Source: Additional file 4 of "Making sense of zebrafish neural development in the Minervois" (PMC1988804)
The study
The report summarises talks on zebrafish sensory systems, brain connectivity and behaviour, with an emphasis on live imaging. One topic is the sensory neurons of the posterior lateral line, which have a peripheral axon and a central axon (to the hindbrain), and how their wiring develops.

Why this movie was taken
It illustrates the peripheral axon of a lateral line sensory neuron in a living embryo. The embryo, about 28 h old (printed "28 hph", probably hours post-fertilisation), was injected with a HuC-Kaede plasmid; HuC drives expression in neurons. Kaede is a fluorescent protein that can be photoconverted, but was not here, so the label is green. No other treatment is stated. Single panel: a rendered volume in a white box with tick marks; no scale value or body orientation is given. The clock at lower left runs from 17:59:11 to 18:58:11 (59 min), about 1 min per distinct frame; the colour bar at lower right marks time. A companion file shows the same axon in three dimensions.

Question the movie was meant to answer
How do the shape and extent of a lateral line axon and its tips change, if at all, over about an hour?

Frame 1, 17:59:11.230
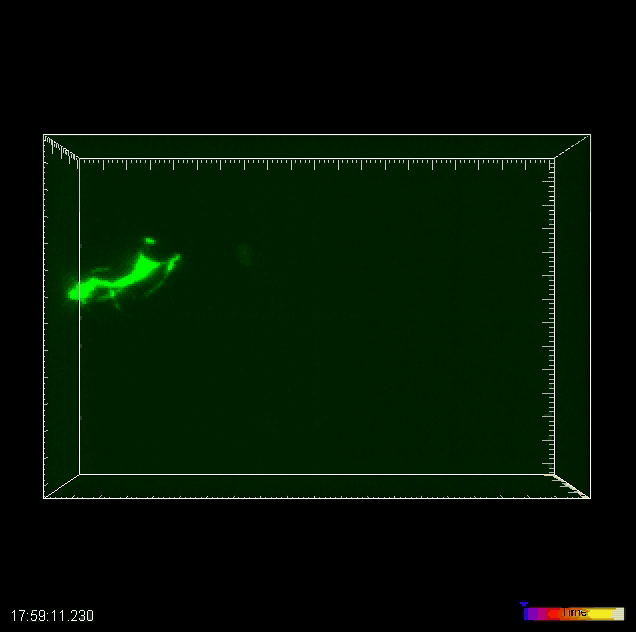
The peripheral axon of a posterior lateral line sensory neuron is caught here apparently mid-outgrowth, ending in a broad, branched growth cone. These neurons sit in a ganglion behind the ear. Each sends a central axon to the hindbrain and a peripheral one down the trunk to hair cells of the neuromasts, the organs that sense water movement. Other work shows that at about this age pioneer growth cones travel within the migrating lateral line primordium, which deposits the neuromasts and attracts axons partly through GDNF, so axon and target move together. Plasmid injection labels neurons mosaically, which lets one axon, or a very few, stand out. Kaede fills the cytoplasm, so it reports cell shape and volume, not actin or microtubules; the primordium, if present, is unlabelled.

The thick shaft swells distally into a flattened expansion, from which fine processes reach forward and one sweeps back. Thin side projections also leave the shaft, so exploratory protrusion is probably not confined to the tip. A bright fragment just off the expansion is probably joined to it by a neurite too thin to detect. One frame cannot show movement; the next hour will test whether the axon advances, and whether its protrusions persist or turn over.

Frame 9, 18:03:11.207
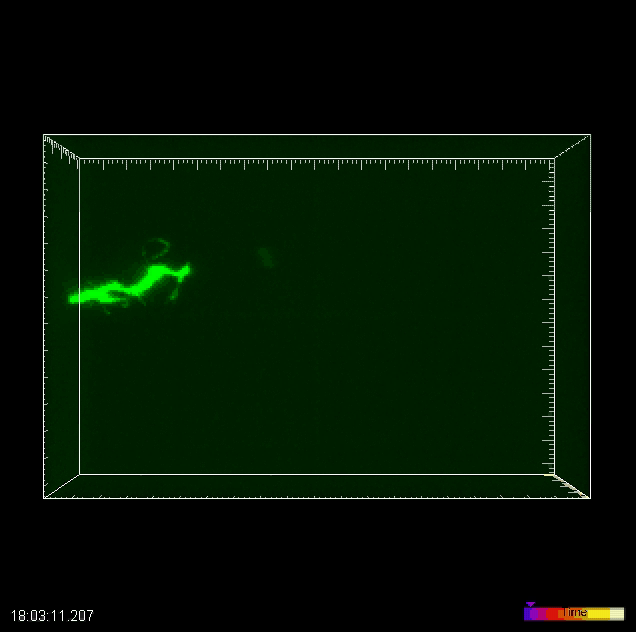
The growth cone is remodelling within minutes while the axon's distal part shifts forward. The broad expansion narrows into a thick, bent shaft, and cytoplasm fills the thin bridge to the leading process, as if that branch were being consolidated. Growth cones elsewhere do this when microtubules and organelles enter a favoured branch, which Kaede cannot show directly. The process sweeping back from the tip shortens, while the bright fragment proves to be the end of a thin stalk that then curls into a loop, supporting the earlier guess that it was attached. A companion three-dimensional view shows that by 18:03 the thick distal end also curves through depth toward the near face, so the flat view foreshortens it.

Behind the cone, shaft side processes also change within minutes, but an open loop persists and moves forward with the expansion. The tip gains less ground, mostly in the last minute. Towing by the migrating primordium could move the shaft this way, but a faint patch ahead also shifts forward, so embryo growth or drift could contribute; net extension is not yet established.

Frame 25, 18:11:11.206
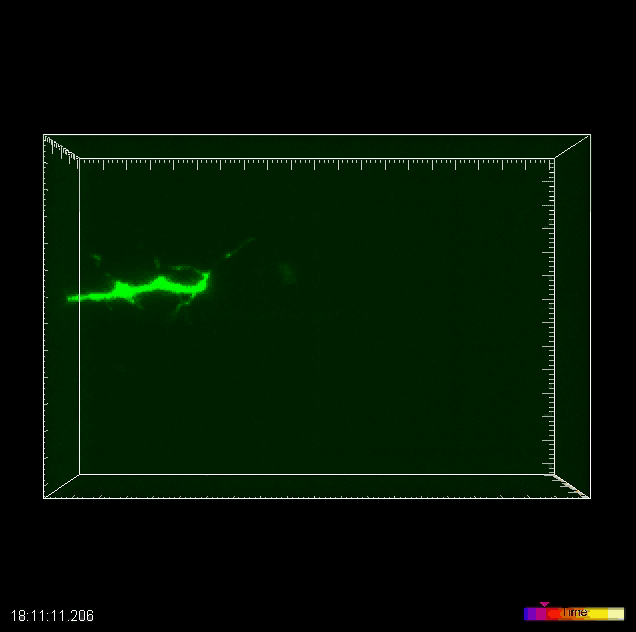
The axon's thick end turns further through depth, and a long filopodium sprouts ahead of it. In the flat view cytoplasm first fills the backward-angled branch beside the tip, which thickens within two minutes, then thins to a few fine threads, as if withdrawn. The companion three-dimensional view shows only a partial loss: the core stays filled and steepens toward the near face, so it is seen nearly end-on, with a fine thread trailing from its end. The new filopodium leaves the side of this upturned arm, not its end, so the axon is starting a fork. It appears only in the last two minutes and is beaded. Its speed fits actin polymerisation.

The loop persists for several minutes, opens into a side stalk, then shrinks to a stub. A shaft process behind it grows and largely fades as fast, so these extensions look exploratory.

The proximal shaft also thins, perhaps through stretching or forward transport of cytoplasm. The thick tip and proximal swelling advance about as far as the faint patch while the mid-shaft lags, so the motion is not uniform drift. Tissue movement or towing remains possible; only the filopodium clearly gains on the patch.

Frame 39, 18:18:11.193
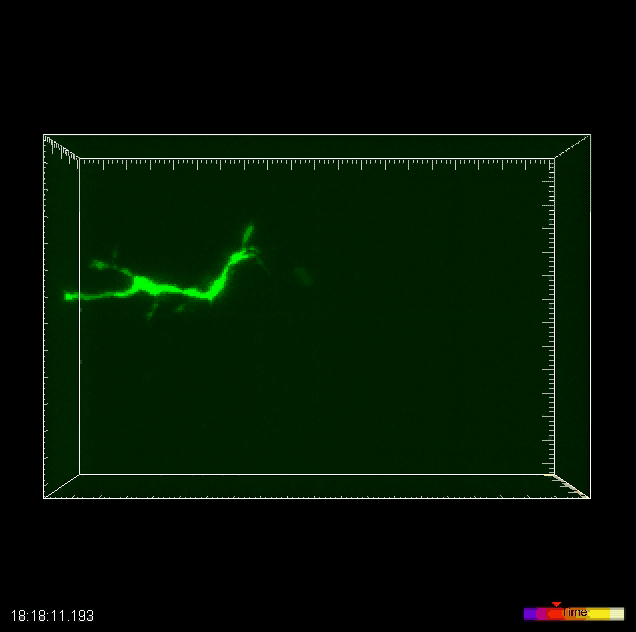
The axon now turns its exploratory filopodium into a new length of thick axon. For about four minutes the filopodium's reach hardly changes while it slowly thickens. Between 18:15 and 18:17 the bright core pushes through it almost to the filopodium's earlier tip, so in the flat view the shaft seems to bend into the new path. This is engorgement: microtubules, organelles and cytoplasm probably enter a protrusion that adhesion has stabilised, though Kaede shows only the filling. A broad lobe forms briefly behind the tip at 18:15, then shrinks. In the companion three-dimensional view the upturned arm beside the new path stays thick throughout, so the axon fills one arm of its fork without emptying the other.

By 18:18 the new tip bears fine filopodia and a thicker, diverging process, so exploration has restarted. The thick tip clearly outpaces both the proximal swelling and the faint patch, which shifts mainly late; drift or uniform towing therefore cannot account for all of this advance. One backward side process persists and fills at its end, so not every shaft protrusion is short-lived.

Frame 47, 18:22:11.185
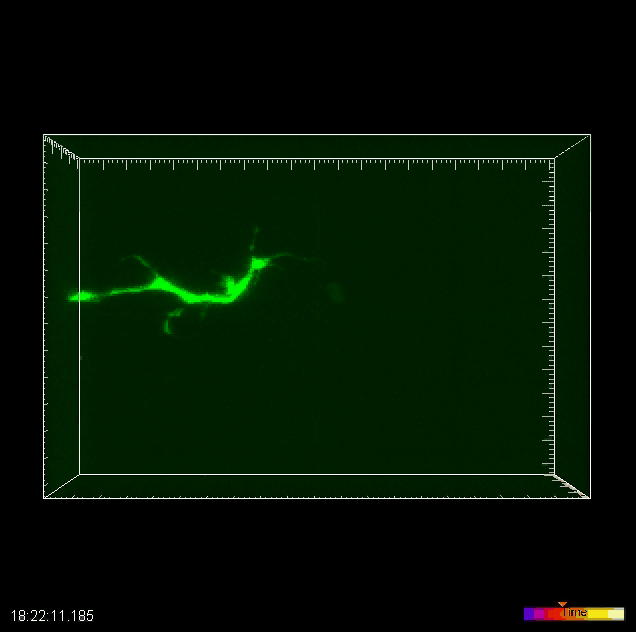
The axon pauses its consolidation and goes back to searching, while its shaft is carried forward. The thick tip sends out a stout, hooked process, which briefly thickens and then draws back into the tip, and the diverging process thins to a faint thread. From 18:21 the tip instead extends a fine filopodium that is long by 18:22, much like the one that later filled; whether this one also stabilises is still open.

The bend and the proximal swelling shift forward steadily, at least as far as the thick tip, so the terminal segment shortens in the flat view. The faint patch travels farthest, mostly late. Here tissue movement or towing explains the shaft's shift better than tip-driven growth; only the new filopodium clearly gains on the patch.

The axon's older arm changes direction. In the companion three-dimensional view its end, deep to or above the new tip, curls back and fills by 18:21 and splays into fine processes by 18:22; the lobe that appears just behind the tip here is probably this end. A hooked shaft process also lengthens and thickens, while the persistent backward process loses its filled end, so filling alone does not guarantee that a branch is kept.

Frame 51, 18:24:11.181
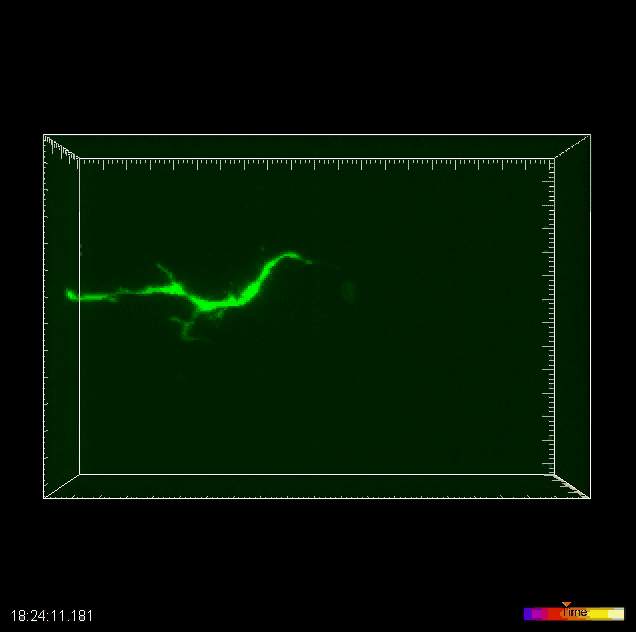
The axon consolidates again, taking up the question left at 18:22: the fine filopodium fills. By 18:23 the blunt tip has drawn out into it, and by 18:24 the filopodium has become a smooth, curved length of axon reaching nearly to its earlier end, with a faint thread beyond. The first cycle included a pause of about four minutes, but this filling starts within a minute or two, so the wait is not fixed. Microtubules and organelles probably enter behind the cytoplasm.

The diverging process thins, then leaves only a speck, so one alternative at the tip is lost. The older arm is not: the lobe behind the tip merges into a swelling of the shaft in the flat view, but the companion three-dimensional view shows the arm still thick at its base, leaning back over the shaft with a filled end. Filling of the leading path therefore does not require the other arm to empty, which weakens strict competition for cytoplasm.

The bend and proximal swelling move forward about as far as the faint patch, consistent with shared tissue movement or towing, while the filled tip gains far more, so the terminal segment really lengthens. The hooked side process rides along and branches at its ends, so shaft exploration continues.

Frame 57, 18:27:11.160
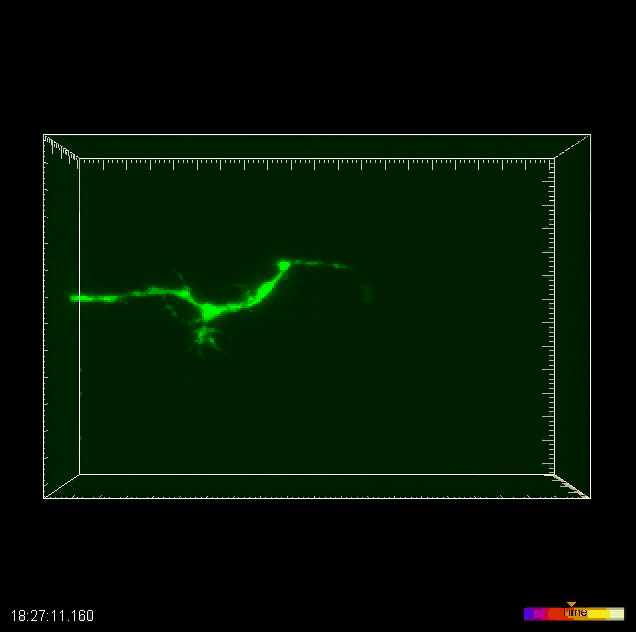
The axon partly reverses its latest consolidation. The newly filled terminal segment kinks at its base by 18:25, then empties back into a compact knob, leaving a thin, beaded process ahead. The filopodium had filled, but did not hold its cytoplasm. The axon has not lost its reach, because the thin process still extends to well beyond the earlier filled end. Weak adhesion or incomplete microtubule entry could explain such draining. In the companion three-dimensional view the knob is a small bump rising through depth, while the older arm sweeps back above the shaft with lumps of cytoplasm, so the axon still maintains two distal arms.

At the shaft bend, the hooked side process breaks into faint pieces, then re-forms by 18:27 as a tuft of splayed filopodia on a thickened base, resembling a small secondary growth cone. The bend swells beneath it, perhaps diverting cytoplasm there, while the backward process on the proximal swelling dwindles to a faint thread.

The proximal swelling and distal shaft move forward nearly as far as the faint patch, again suggesting shared movement or towing, but the bend lags, perhaps held by its branch.

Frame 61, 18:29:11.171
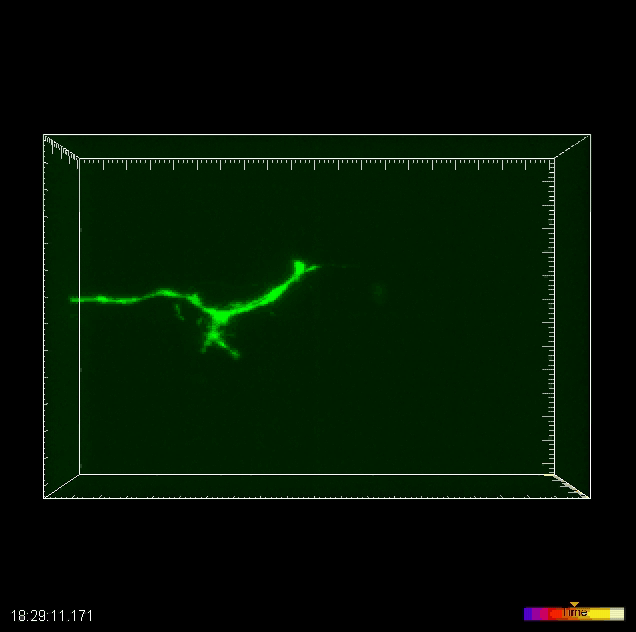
The axon's side branch strengthens while its leading process weakens. At the bend, the tuft of filopodia becomes a small fork: by 18:28 cytoplasm has filled a central node, and by 18:29 a clearer stalk joins it to the shaft, with one prong lengthening forward and a shorter one angled back. This supports the secondary growth cone reading, with a few protrusions probably kept as finer ones are lost.

At the tip, the leading process dims to a short stub with a barely detectable thread, whose reach hardly changes as the knob moves toward it. The knob becomes less round but does not refill the process. The companion three-dimensional view shows why: by 18:29 the knob has grown into a stout process rising through depth toward the near face. Cytoplasm at the tip is therefore redirected rather than simply withdrawn, and its loss from the thread need not mean that the side branch has taken it.

The knob and bend advance together, slightly farther than or level with the faint patch, so towing or tissue movement could explain most of the shift. The bend no longer lags, so its branch is not a lasting anchor. The elongated swelling in the distal shaft lies where the older arm leaves it, now thinning at its end into fine threads.

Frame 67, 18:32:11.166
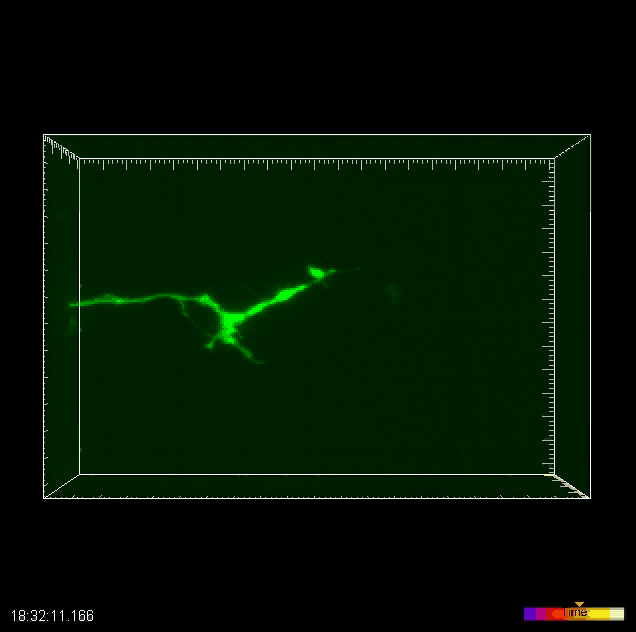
The axon keeps investing in its side branch while the tip stays stalled. By 18:30 cytoplasm has filled the stalk and both prongs, and by 18:31 the stalk is about as thick as the shaft, which narrows just beyond the bend. By 18:32 that neck has refilled and the stalk and bend merge into one triangular mass, so the narrowing was transient. The forward prong extends a fine filopodium and gains on the faint patch, but it thins as it lengthens; the backward prong hardly extends.

The terminal shaft straightens and narrows behind the knob, perhaps under tension, as a short stub re-forms ahead. The knob looks like an angled side lobe because, in the companion three-dimensional view, its stout upward process now leans back. The distal swelling is where the older arm rises from the shaft; that arm still curls back above the axon and ends in fine filopodia. The leading thread gains no more than the patch, so net growth there is unproven.

The shaft swellings travel nearly with the patch while the bend lags again, so its branch may drag intermittently. Faint fragments behind the bend now join into a thread running from the shaft toward the backward prong, suggesting they were parts of very thin processes.

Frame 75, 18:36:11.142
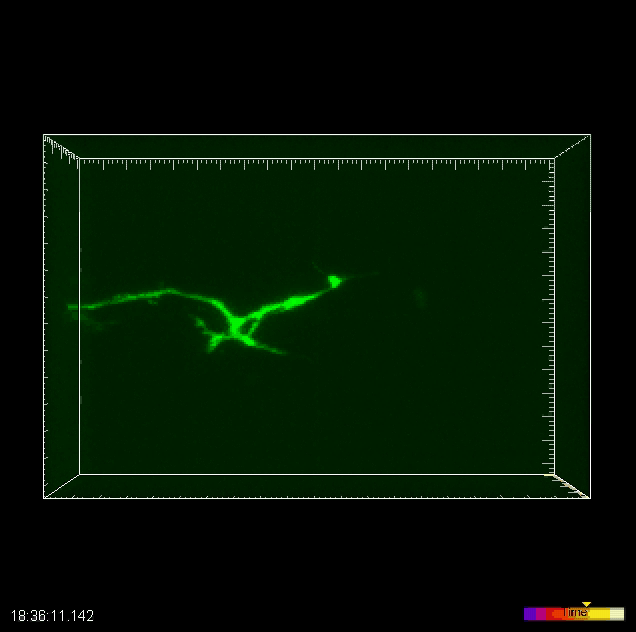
The axon consolidates its side branch while the leading tip stays compact and does not fill its thread. By 18:34 cytoplasm has thickened the forward prong into the path its filopodium explored, and the prong then tapers into a faint new extension. The backward prong nearly vanishes at 18:33, returns as thin, branching filopodia, and is thick again by 18:36, so the fork's persistence hides rapid turnover of its parts.

At the tip, the stub and the process rising from the knob are absorbed into a rounded node bearing fine threads. The older arm begins to fail: in the companion three-dimensional view its distal half, filled in places at 18:33, thins toward a single long thread by 18:36. The knob and its leading thread advance less than the faint patch. The bend hardly moves, so the terminal segment lengthens; the branch may be holding the bend while the distal axon is pulled or grows forward. This unequal motion weakens uniform towing, though not towing itself.

Small spurs in front of the stalk precede a strut that appears to link prong and distal shaft at 18:36. It could be self-contact, or merely overlap in depth.

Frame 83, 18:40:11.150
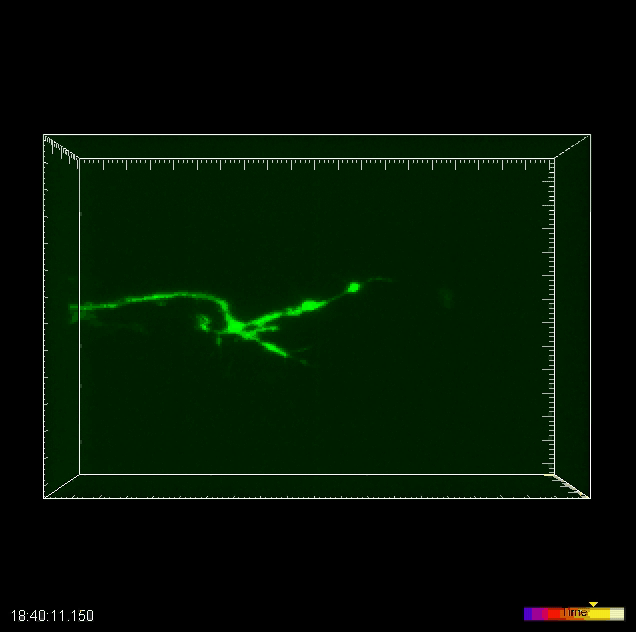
The axon's branch point holds still while the shaft on both sides moves forward, strengthening the idea that the branch anchors it, at least for now. The shaft behind crowds into a steeper curve, while the segment ahead lengthens and partly thins, as if stretched. The distal swelling and rounded knob advance less than the faint patch, with only a thin neck between them. The leading thread gains least and stays unfilled, so pulling on the distal axon, perhaps by the primordium, fits better than tip-driven growth. The older arm keeps shrinking: by 18:39 the companion three-dimensional view shows only a thick base, at the distal swelling, and one fine thread arching back. The distal branch begun from its side is now the leading path.

Within the side branch, cytoplasm shifts outward: the forward prong's thick base thins from 18:39, leaving a filled distal segment with fine forked filopodia but little net gain in reach. The strut thickens, sprouts forward, and by 18:40 ends freely between prong and shaft. It was therefore a separate process, with any contact temporary or only apparent. The backward prong splits into fine filopodia, then shrinks to a short stub and a curled ending on a thin thread, so it was not consolidated.

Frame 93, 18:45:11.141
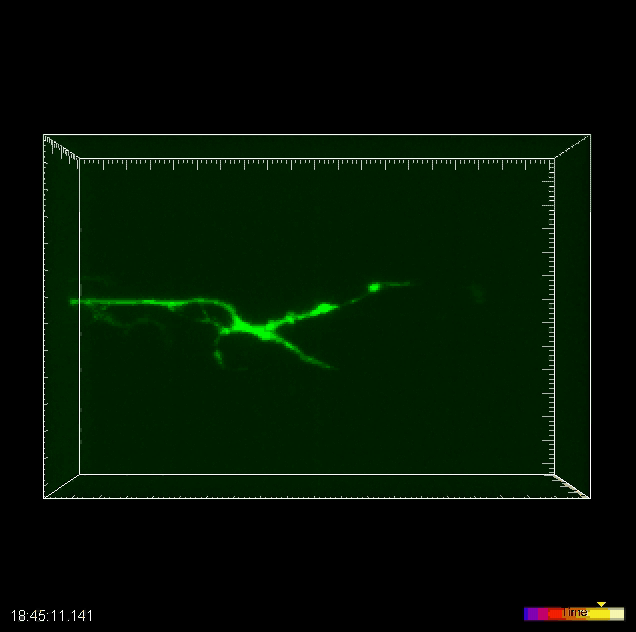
The axon commits more cytoplasm to its side branch, and the strut between branch and distal shaft disappears as they join in a thick, elongated junction. By 18:42 the forward prong has filled continuously along the path of its fine filopodia. It splays into a small growth-cone-like end at 18:43–18:44, then tapers and thins by 18:45. Its filled end gains on the faint patch at first, but its outermost reach only about matches it, so this is mainly engorgement of explored ground. The divergence point shifts distally, as if the strut were absorbed or the two arms zippered together by adhesion.

The bend creeps forward less than its neighbours, so the branch is at most a slipping anchor. The shaft behind straightens, consistent with tension. The knob and swelling lag the patch too. The leading thread brightens and dims by turns from 18:41 and extends mainly at 18:44–18:45, so cytoplasm enters it intermittently.

The curled backward ending shrinks by 18:43, then a downward process with a filled end appears by 18:44, so turnover continues there. Close to where the shaft enters the volume, a dim, fine process also advances beside it; the companion three-dimensional view joins it to the shaft, so it is probably a new collateral.

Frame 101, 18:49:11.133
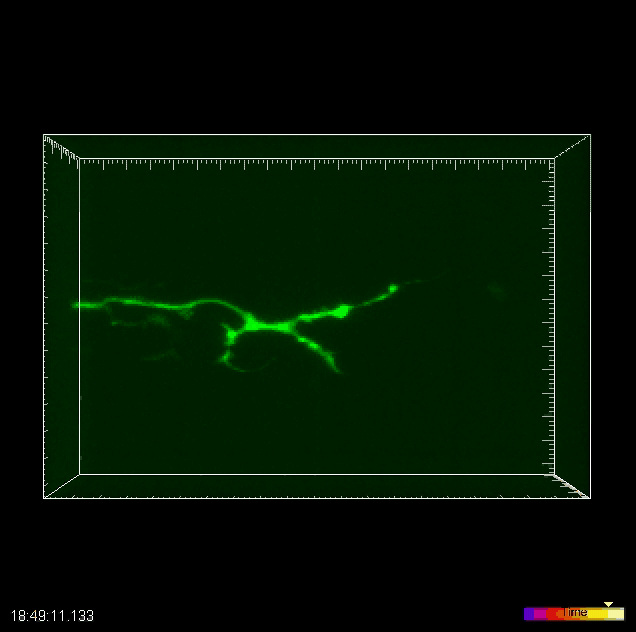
The axon reopens its leading path to cytoplasm while continuing to remodel the side branch. The neck between distal swelling and knob is barely detectable until 18:48, then fills into a continuous neurite by 18:49 as the knob shrinks. The knob's contents may be spreading backward, or cytoplasm may be arriving from the swelling. Swelling and knob only match the faint patch's shift, fitting towing or tissue movement, but the leading thread gains on it late, becoming very faint, so exploration has resumed.

The forward prong forks at its end by 18:47, then resolves into one thicker, downturned tip that falls behind the patch. The divergence point moves forward faster than this tip, so the prong shortens and the shared junction lengthens into a bar. Continued zippering or stretching could do this.

The backward process, discounted at 18:40, now fills into a continuous branch, with a fine filopodium arcing forward from its end. The axon therefore holds two filled side branches rather than one winner, weakening strict competition for cytoplasm. The dim collateral nearer the cell body visibly leaves the shaft at a small kink by 18:49, and its end begins to curl.

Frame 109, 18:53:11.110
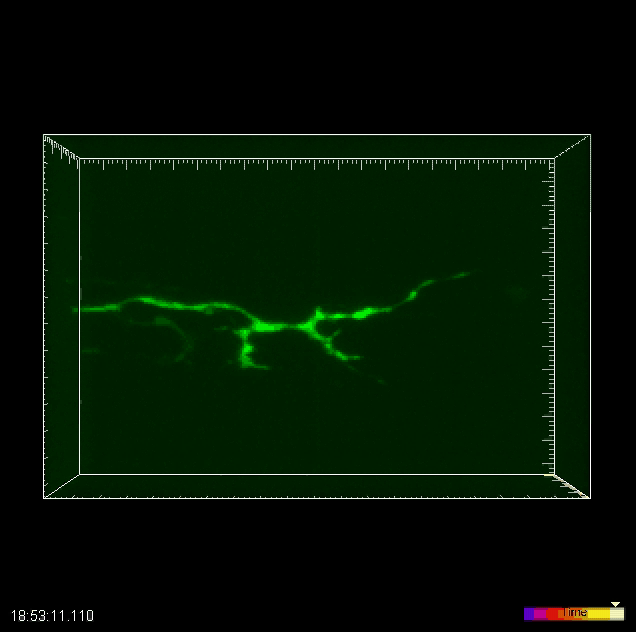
The axon ends the long stall of its leading path by filling the thread ahead. The knob elongates by 18:50 and has spread into a beaded, brighter process by 18:51, and by 18:53 label reaches about as far as the faint thread's earlier extent, allowing for shared movement. Cytoplasm thus went forward too, not only backward as I suggested at 18:49. The swelling and outermost reach only match the faint patch's shift, so this is engorgement of explored ground rather than clear new extension.

The junction between the two arms lengthens and thins in its middle as the divergence point keeps pace with the patch and the bend lags. That favours stretching between an anchored bend and a pulled distal axon over zippering.

Both side branches persist with different ends. The forward prong forks by 18:52 and sends out a faint filopodium that gains on the patch. The backward branch loses its long arc by 18:51, but thickens and forms a forward-pointing foot. Filling of the tip alongside both branches again argues against strict competition.

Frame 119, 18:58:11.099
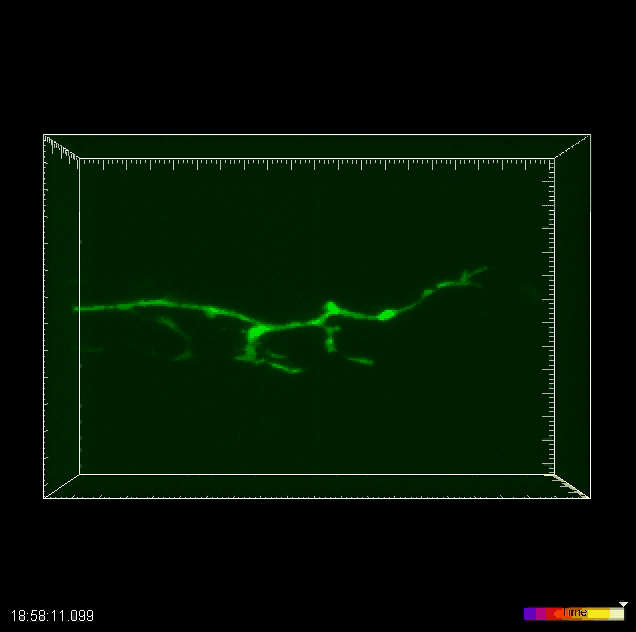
The axon restores its leading path and rebuilds a small growth cone at its tip. The terminal process dims through 18:55–18:56, so its filling was not yet stable, then refills by 18:57–18:58 and ends in splayed filopodia. Swelling and tip gain modestly on the faint patch, so some local pulling or real extension probably adds to shared movement.

The proximal shaft straightens and the stretched junction thins to ordinary axon calibre while the bend stays nearly fixed, again fitting tension against an anchor. Cytoplasm gathers at the bend, at the base of the backward branch, whose foot lengthens forward beyond a thin neck. The forward prong loses its long filopodium and its middle empties, leaving a stub and a filled distal piece, which the companion three-dimensional view still joins by a thin link. Its persistence, noted at 18:53, now looks less secure. The dim collateral behind the bend has curled into a hook.

Over the hour, the shaft moves forward with the faint patch, both slowing between about 18:05 and 18:17, while tips and branches repeatedly explore, fill and drain. The shared slowing points to a common tissue movement or towing; net tip-driven growth remains hard to separate from it.

